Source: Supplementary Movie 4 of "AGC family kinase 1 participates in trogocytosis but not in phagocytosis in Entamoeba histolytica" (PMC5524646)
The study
The authors look for PtdIns(3,4,5)P3-binding proteins in this parasite and test, by gene silencing, uptake assays and live imaging, what two related AGC family kinases, EhAGCK1 and EhAGCK2, do in its different kinds of uptake: pinocytosis, phagocytosis of red blood cells or dead cells, and trogocytosis (biting off and ingesting fragments of live cells).

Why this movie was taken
To follow EhAGCK1 while a trophozoite feeds on live mammalian cells. The trophozoite constitutively expresses full-length EhAGCK1 with GFP at its N terminus (green). The live CHO cells were pre-stained with a CellTracker dye, shown in red (probably CellTracker orange). Single panel, live confocal imaging with a 63x oil objective at 35 °C. The printed clock runs from 0.000 to 1.320 s over 12 frames, about 0.12 s apart. The scale bar is probably 10 µm, as in the matching figure; the movie's own legend does not state it.

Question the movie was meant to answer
Where is GFP-EhAGCK1 in the trophozoite during its contact with live CHO cells, and does its distribution change over time?

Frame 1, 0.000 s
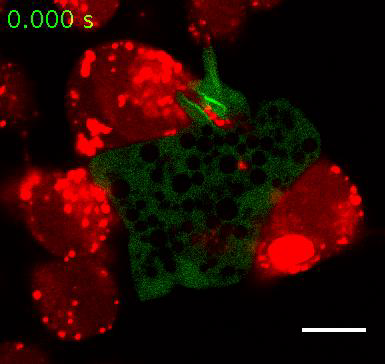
The trophozoite is feeding on live CHO cells by trogocytosis, in which it grips a living neighbour, draws part of it into a narrow, membrane-lined tunnel and pinches off a fragment. In this parasite the tunnel leads from the prey to a compartment still being filled, the trogosome (PMC8616307), and such uptake depends on local phosphoinositide signalling and actin remodelling. AGC kinases such as EhAGCK1 could link the two, and the movie asks where this one acts and for how long.

An attempted bite appears to be under way. GFP-EhAGCK1 is concentrated in two thin, nearly parallel lines where the trophozoite meets its largest CHO neighbour, and CellTracker-stained material lies along and just beyond them, as expected if the kinase lines the walls of a tunnel holding stretched prey. Contact alone does not seem to recruit it: the broad interfaces with other CHO cells show no comparable line. Elsewhere the kinase is diffuse in the cytosol and excluded from many round vacuoles. A finger-like protrusion reaching another CHO cell is brighter but has no such membrane line, perhaps because it contains vacuole-free cytoplasm.

A small stained spot lies deeper in the trophozoite, about 7 µm beyond the inner end of the bright prey if the scale bar is 10 µm, without an obvious kinase coat. It could be an earlier meal or the far end of this bite; one optical section cannot say, nor whether the prey piece is still attached.

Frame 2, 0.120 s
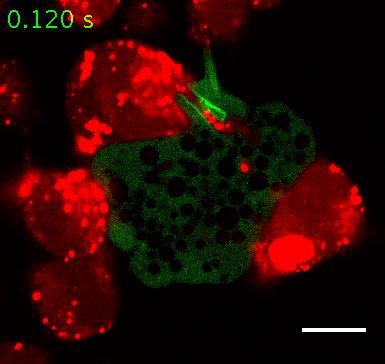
The trophozoite is remodelling its body while it keeps hold of the bite. Beside the CHO neighbour on its flank it has pushed out a rounded lobe of vacuole-free cytoplasm. At its free edge, the two clear projections have been replaced by a smoother margin with vacuoles close behind it. The vacuoles have also shifted, suggesting that cytoplasm is flowing, probably driven by actomyosin contraction. That is a lot of movement for 0.12 s in a cell whose crawling speed is typically about 0.4 µm/s (PMC10217974), so the printed clock is probably mis-scaled and I would not derive speeds from it.

GFP-EhAGCK1 fills the new lobe evenly, without a membrane line, so making a protrusion against a CHO cell does not by itself appear to recruit it. At the bite, both kinase-lined walls persist and have swung slightly together, by less than 10 degrees, with the prey between them. The stronger wall is now more continuous toward the prey, though a small focus shift could do this. CellTracker-stained material remains between and beyond the walls, with no visible pinching off.

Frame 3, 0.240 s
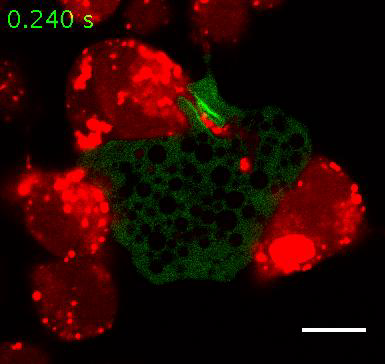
The trophozoite keeps its grip on the largest CHO neighbour while the whole bite begins to pivot and cytoplasm is redistributed around it. The finger reaching the more distant CHO cell has shortened to a stub, leaving a faint spot of GFP near its former tip. It may have retracted, or its thin shaft may have left the optical section. The broad base of the lip that carried it has also shrunk. On the opposite side, the rounded flank lobe has flattened, and a wedge of vacuole-poor cytoplasm now pushes between two CHO cells. Neither the wedge nor the stub has a kinase line along its edge.

At the bite, GFP-EhAGCK1 still lines both walls, the stronger one now nearly a single straight streak, turned roughly another 10 degrees. This persistence while protrusions come and go suggests that recruitment is tied to the tunnel, probably to its membrane lipids or actin.

CellTracker-stained prey remains in the tunnel. Dim staining now leads from its inner end toward the deeper spot, which itself looks larger, so the spot probably belongs to this bite rather than to an earlier meal. Neither has an obvious kinase coat deep inside.

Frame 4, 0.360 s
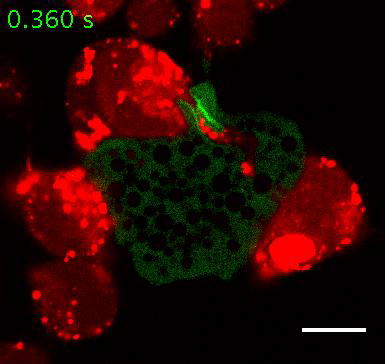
The trophozoite keeps drawing on the same CHO neighbour while the bite continues to swing: the kinase-lined wall has turned more than 10 degrees in this step, and about 30 since the start, although the CHO cell itself has hardly moved. The lip on the stronger side, having lost its finger and most of its broad base, now stands as a narrow column, so withdrawal of that cytoplasm may be what lets the neck turn.

The dim stained track is now easier to follow. It runs from the bright prey in the tunnel, bends inward and reaches the deeper spot. This strengthens the idea of one long, stretched piece of prey, with the bend and spot probably inside a forming trogosome, though one section cannot prove continuity. There is still no sign of pinching off.

GFP-EhAGCK1 stays on the tunnel walls but unevenly. The stronger line is brightest along its middle and fades toward its inner end, while the opposite wall is lost before it reaches the bend. The kinase may be leaving the deeper membrane, or the wall may be tilting out of focus. The bent inner track still lacks a clear coat, so recruitment probably marks the neck near the mouth.

Elsewhere the wedge between two CHO cells has blunted and vacuoles have moved up behind it, some faintly stained, perhaps holding earlier-ingested material.

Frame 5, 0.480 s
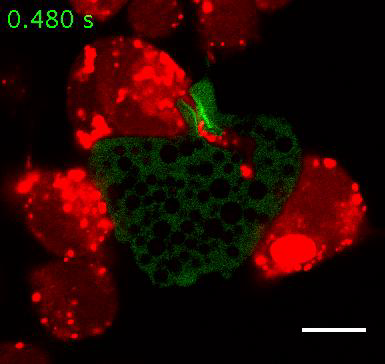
The trophozoite holds the same bite, still swinging it: the neck has turned about another 10 degrees, roughly 40 in all, before any large protrusion has formed elsewhere. GFP-EhAGCK1 again lines both sides of its neck. The wall opposite the stronger line, which looked faint and broken, is now a thin, nearly continuous line. Its earlier fading was therefore more likely tilt or focus than kinase leaving the membrane. The stronger wall stays brightest along its middle, and the bent inner track still shows no clear coat.

Dim CellTracker staining fills the mouth between the walls, leading from the CHO cell to the bright prey inside, so the piece is probably still attached. Just past the neck the stained track looks more beaded, perhaps because dye-rich prey organelles are strung along it, and its beads now lie nearer the deeper spot, which has barely moved. I see no severing.

The wedge between two CHO cells has drawn back further, while a small vacuole-free bulge with evenly raised GFP has appeared at the free edge. The stub toward the distant CHO cell now tapers toward a faint thread, possibly a remaining tether.

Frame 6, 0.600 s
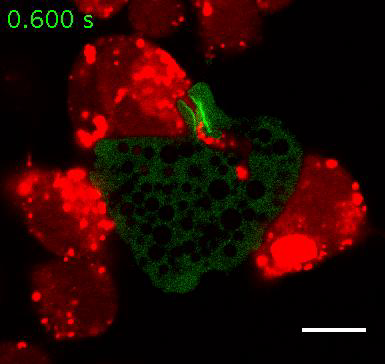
The trophozoite is pushing out a new lobe on the side away from the bite while its grip holds. The small bulge at the free edge has grown into a broad, rounded, vacuole-free lobe. *Entamoeba* explores by pseudorandom blebbing (PMC10217974), so this is probably cytoplasm squeezed out by cortical contraction. GFP-EhAGCK1 fills it evenly with no membrane line, so even a growing protrusion does not concentrate the kinase.

At the neck, whose swing has slowed, both kinase-lined walls are sharp and continuous. The line on the thinner side now seems to reach the tip of its lip and perhaps curl round it, suggesting that recruitment extends to the rim of the mouth. Dimly stained CHO cytoplasm still fills the opening and meets the bright prey inside, with no severing. The inner end of the dye-rich prey lies closer to the deeper spot than at the start, as if more prey were gathering there. The spot has barely moved and remains uncoated.

The stub toward the distant CHO cell is now blunt and its thread is no longer visible, so the tether probably broke, retracted or left focus.

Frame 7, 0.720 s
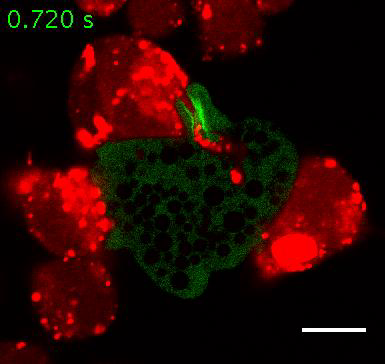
The trophozoite lets cytoplasm flow into its newest lobe while the bite stays anchored. A large vacuole and several small ones now sit inside the lobe at the free edge, which was vacuole-free a frame ago. This fits a bleb-like bulge that cytosol fills first and organelles enter later. A pointed, vacuole-poor wedge has also pushed out again between the two CHO cells on the flank, still without a kinase line.

At the neck, GFP-EhAGCK1 remains on both walls. The stronger line looks broader and brighter along its middle, perhaps from more kinase arriving, though a slight tilt of the wall would look the same. The opposite line follows the tunnel side of its lip, but its curl round the tip is less clear, so I hold the rim idea loosely.

Dim CHO cytoplasm still connects through the mouth to a beaded inner track, with no visible severing. The deeper spot has shifted slightly inward, as has a neighbouring vacuole, so bulk flow may have carried it. It remains uncoated.

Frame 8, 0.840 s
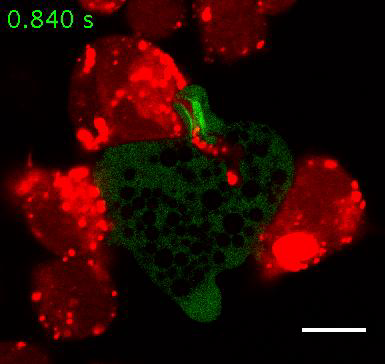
The trophozoite seems to be drawing the lips of the bite together while it pushes a second surge of cytoplasm out of its free edge. The thicker lip now overhangs the mouth, and the dimly stained strand of CHO cytoplasm enters through a narrower gap, although within the neck it is about as wide as before. This could be an early step toward pinching off, but the strand still reaches the bright prey inside, and a slight tilt could also narrow the gap.

GFP-EhAGCK1 on the thicker lip has spread from a sharp line into a band that ends short of the overhanging tip, which is only diffusely labelled. That weakens my rim idea: the kinase favours the tunnel wall. The band's peak is lower and its total signal is no greater than a frame ago, so the spreading is more likely a wall seen obliquely than new recruitment. The opposite wall remains a thin line.

The new lobe, advanced by nearly 4 µm if the scale bar is 10 µm, is again vacuole-free and evenly filled, with the vacuoles held at its base, while the flank wedge has withdrawn. Dim staining leads clearly down to the deeper spot, supporting one stretched piece of prey, still uncoated deep inside.

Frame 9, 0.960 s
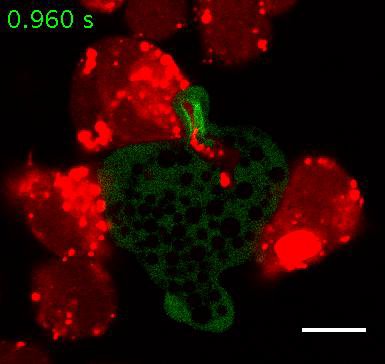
The trophozoite now appears to have closed its lips over the mouth of the bite. The dim strand of CHO cytoplasm, which ran in from the neighbour a frame ago, ends bluntly inside the neck, with trophozoite cytoplasm between it and the CHO cell. This could be the start of pinching off, but a connection may persist above or below this section.

GFP-EhAGCK1 still lines both sides of the enclosed strand. The stronger band has lost roughly a third of its signal and become uneven, while the thin opposite wall and the diffuse cytosol are no dimmer. That rules out bleaching and may mean some kinase is leaving one wall, or that this wall has tilted or left focus. Closure, if real, has not released the kinase completely. The inner beaded track and deeper spot remain uncoated.

Meanwhile, vacuoles have poured into the free-edge lobe, leaving a bright vacuole-free pocket on one side, probably a fresh bleb. The body has narrowed slightly at both flanks, and the deeper spot has shifted along with nearby vacuoles, consistent with contraction driving cytoplasm into the lobe.

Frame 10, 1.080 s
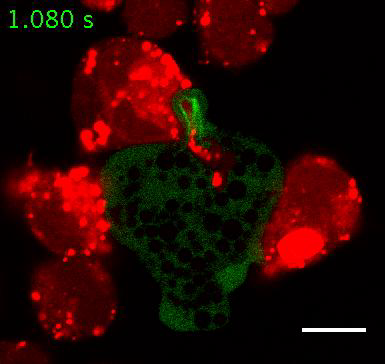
The trophozoite keeps the mouth of the bite closed in this section, and the cut-off-looking end of the prey strand has rounded into a small bulb, with a tighter waist between it and the bright prey further in. A severed end would tend to round up like this, but so might a strand squeezed by the neck, and a link to the CHO cell outside this plane remains possible.

GFP-EhAGCK1 borders both sides of the bulb, and the lines now converge toward its outer end. The stronger side is bright beside the bulb but has faded further in, so its total signal has not recovered. The lip cytoplasm around it is dimmer too, which suggests that the neck is thinning or tilting in this section more than that the kinase alone is leaving. Deeper in, dimly stained prey cytoplasm surrounds the beads in a wider pocket, still without a clear coat, and the dye-rich prey has drawn closer to the deeper spot.

A new vacuole-free bleb has erupted between the free-edge lobe and the CHO cell opposite, evenly filled with GFP. Renewed cortical contraction probably drives it, again without drawing the kinase to the membrane.

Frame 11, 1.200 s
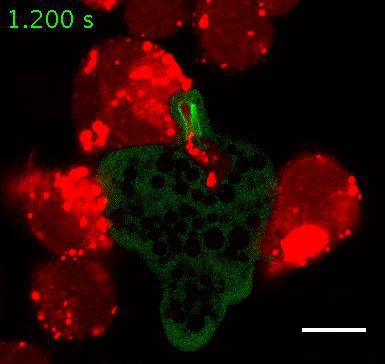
The trophozoite is shifting cytoplasm into its free-edge lobe while keeping the bite closed in this section for a third frame. The lobe has lengthened behind a clear, vacuole-free cap, and the fresh bleb beside it has broadened into a smooth shoulder. The opposite CHO-facing flank has pulled in, consistent with contraction pushing cytoplasm toward the lobe. Cap and shoulder are filled by GFP-EhAGCK1 without a membrane line.

At the neck, the kinase still forms two lines that converge around the outer end of the prey strand, with the same side stronger. Its persistence argues against rapid release on closure, if the mouth is truly closed. The strand's end now looks more tapered than bulbous, so I lean less on its rounding as a sign of severing; a link outside this plane remains possible.

Deeper in, dim prey cytoplasm surrounds the beads and reaches the deeper spot, supporting a single ingested piece, still without a clear kinase coat.

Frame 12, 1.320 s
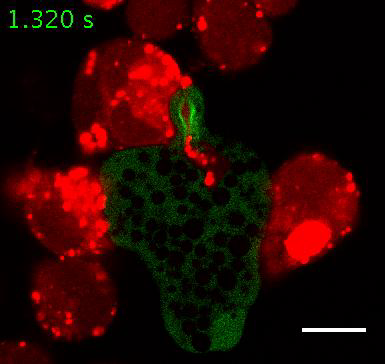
The trophozoite ends the movie still holding its bite, now squeezed into a slender spindle of prey within a rounded neck. A very faint streak of stain may run from the spindle's outer end toward the CHO cell, but it is barely above the surrounding signal, so whether the prey is still attached or already cut off is left open. What this section does show is narrowing. Inward, a thin waist joins the spindle to the beaded track, whose inner end now lies only about 2 to 3 µm from the deeper spot, against about 7 µm at the start, if the scale bar is 10 µm. The prey seems to have gathered into one uncoated pocket, probably the forming trogosome.

GFP-EhAGCK1 bows around both sides of the spindle, more evenly than before, so the earlier imbalance was probably partly tilt. It remains at the constricted neck, perhaps holding or tightening it through local lipid and actin signalling, though localization alone cannot show that. The total line signal is well below its peak, but the lip cytoplasm has dimmed with it, so this is not clear evidence of release.

At the free edge, the bleb and lobe have merged and vacuoles have streamed to the tip, leaving one vacuole-free pocket. Neither this edge nor the other CHO contacts gained a kinase line.

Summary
The trophozoite practises trogocytosis: it grips a live CHO cell, draws part of it into a tunnel and narrows the neck. At 0.000 s GFP-EhAGCK1 already lined two tunnel walls around CellTracker-stained prey. From 0.000 to 0.480 s a finger toward another CHO cell withdrew and the bite pivoted by about 40 degrees, while a dim track came into view linking the prey to a deeper spot, probably one stretched piece. From 0.600 s the trophozoite pushed bleb-like, vacuole-free lobes from its free edge, and vacuoles followed. The mouth narrowed at 0.840 s and looked closed in this section from 0.960 s, leaving a spindle of prey in the neck; a streak toward the CHO cell at 1.320 s is too faint to decide attachment. Over the movie the dye-rich prey and the deeper spot drew together, from about 7 to 2.5 µm apart if the scale bar is 10 µm. Severing was not shown. Probably, local lipid signalling recruits the kinase while actomyosin reshapes neck and body; neither was imaged. The free edge would have moved at about 30 µm/s by the printed clock, far above the 0.38 µm/s reported for crawling (PMC10217974), so these times give order, not reliable speeds.

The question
The movie answers this partly. GFP-EhAGCK1 is diffuse in cytosol, excluded from vacuoles, and concentrated on both walls of the bite's neck in every frame (0.000 to 1.320 s). Broad CHO contacts and new lobes show no such line, so contact or protrusion alone does not appear sufficient. In the study's companion movies the same kinase makes no line around dead CHO cells, while EhAGCK2 outlines both the walls and the open cup on live ones. Here the distribution changes in shape and amount: two lines at 0.000 s, strongest on one wall at 0.720 s, spread and weaker at 0.840 s, about a third lower by 0.960 s, and paired curves around the prey at 1.320 s. Cytosolic signal stayed steady, so bleaching is not the cause, but the lip cytoplasm dimmed too, so thinning, tilt or focus could explain the fall. The inner track and end spot lack a clear coat throughout. Recruitment at the start and release after severing were not captured.

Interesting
First, the kinase coat stops near the inner waist although stained prey continues inward (0.960 and 1.320 s). This fits the described division between a trogocytic tunnel and the trogosome it fills (PMC8616307, a review that includes this study's result). The phosphatase EhPTEN1 likewise gathers around the tunnel and leaves after closure (PMC9122207). I am moderately sure of the boundary, unsure of its cause. Co-imaging a PtdIns(3,4,5)P3 reporter and an actin marker in z-stacks would test it.

Second, the neck swings by about 70 degrees, and some 40 of these came by 0.480 s, before the free-edge lobe grew. Outflow into the lobe therefore cannot have started the turn. Withdrawal of the finger and its broad base coincides better with it and may have freed the lip, with body contraction perhaps adding pull later. The turn and its timing are clear; the force is a guess. Laser-cutting the neck and measuring recoil, or myosin II inhibition, would test it.

Third, the dye-rich, beaded prey closes steadily on the deeper spot while the strand in the neck stays dim and smooth (0.480 to 1.320 s). Prey organelles may enter early and collect in one compartment, leaving mostly cytoplasm in the neck. The approach is clear in this plane, but a tilting track would also shorten, and the dye may label unevenly. Z-stacks with CHO cells labelled for mitochondria, lysosomes and plasma membrane would show what is taken.

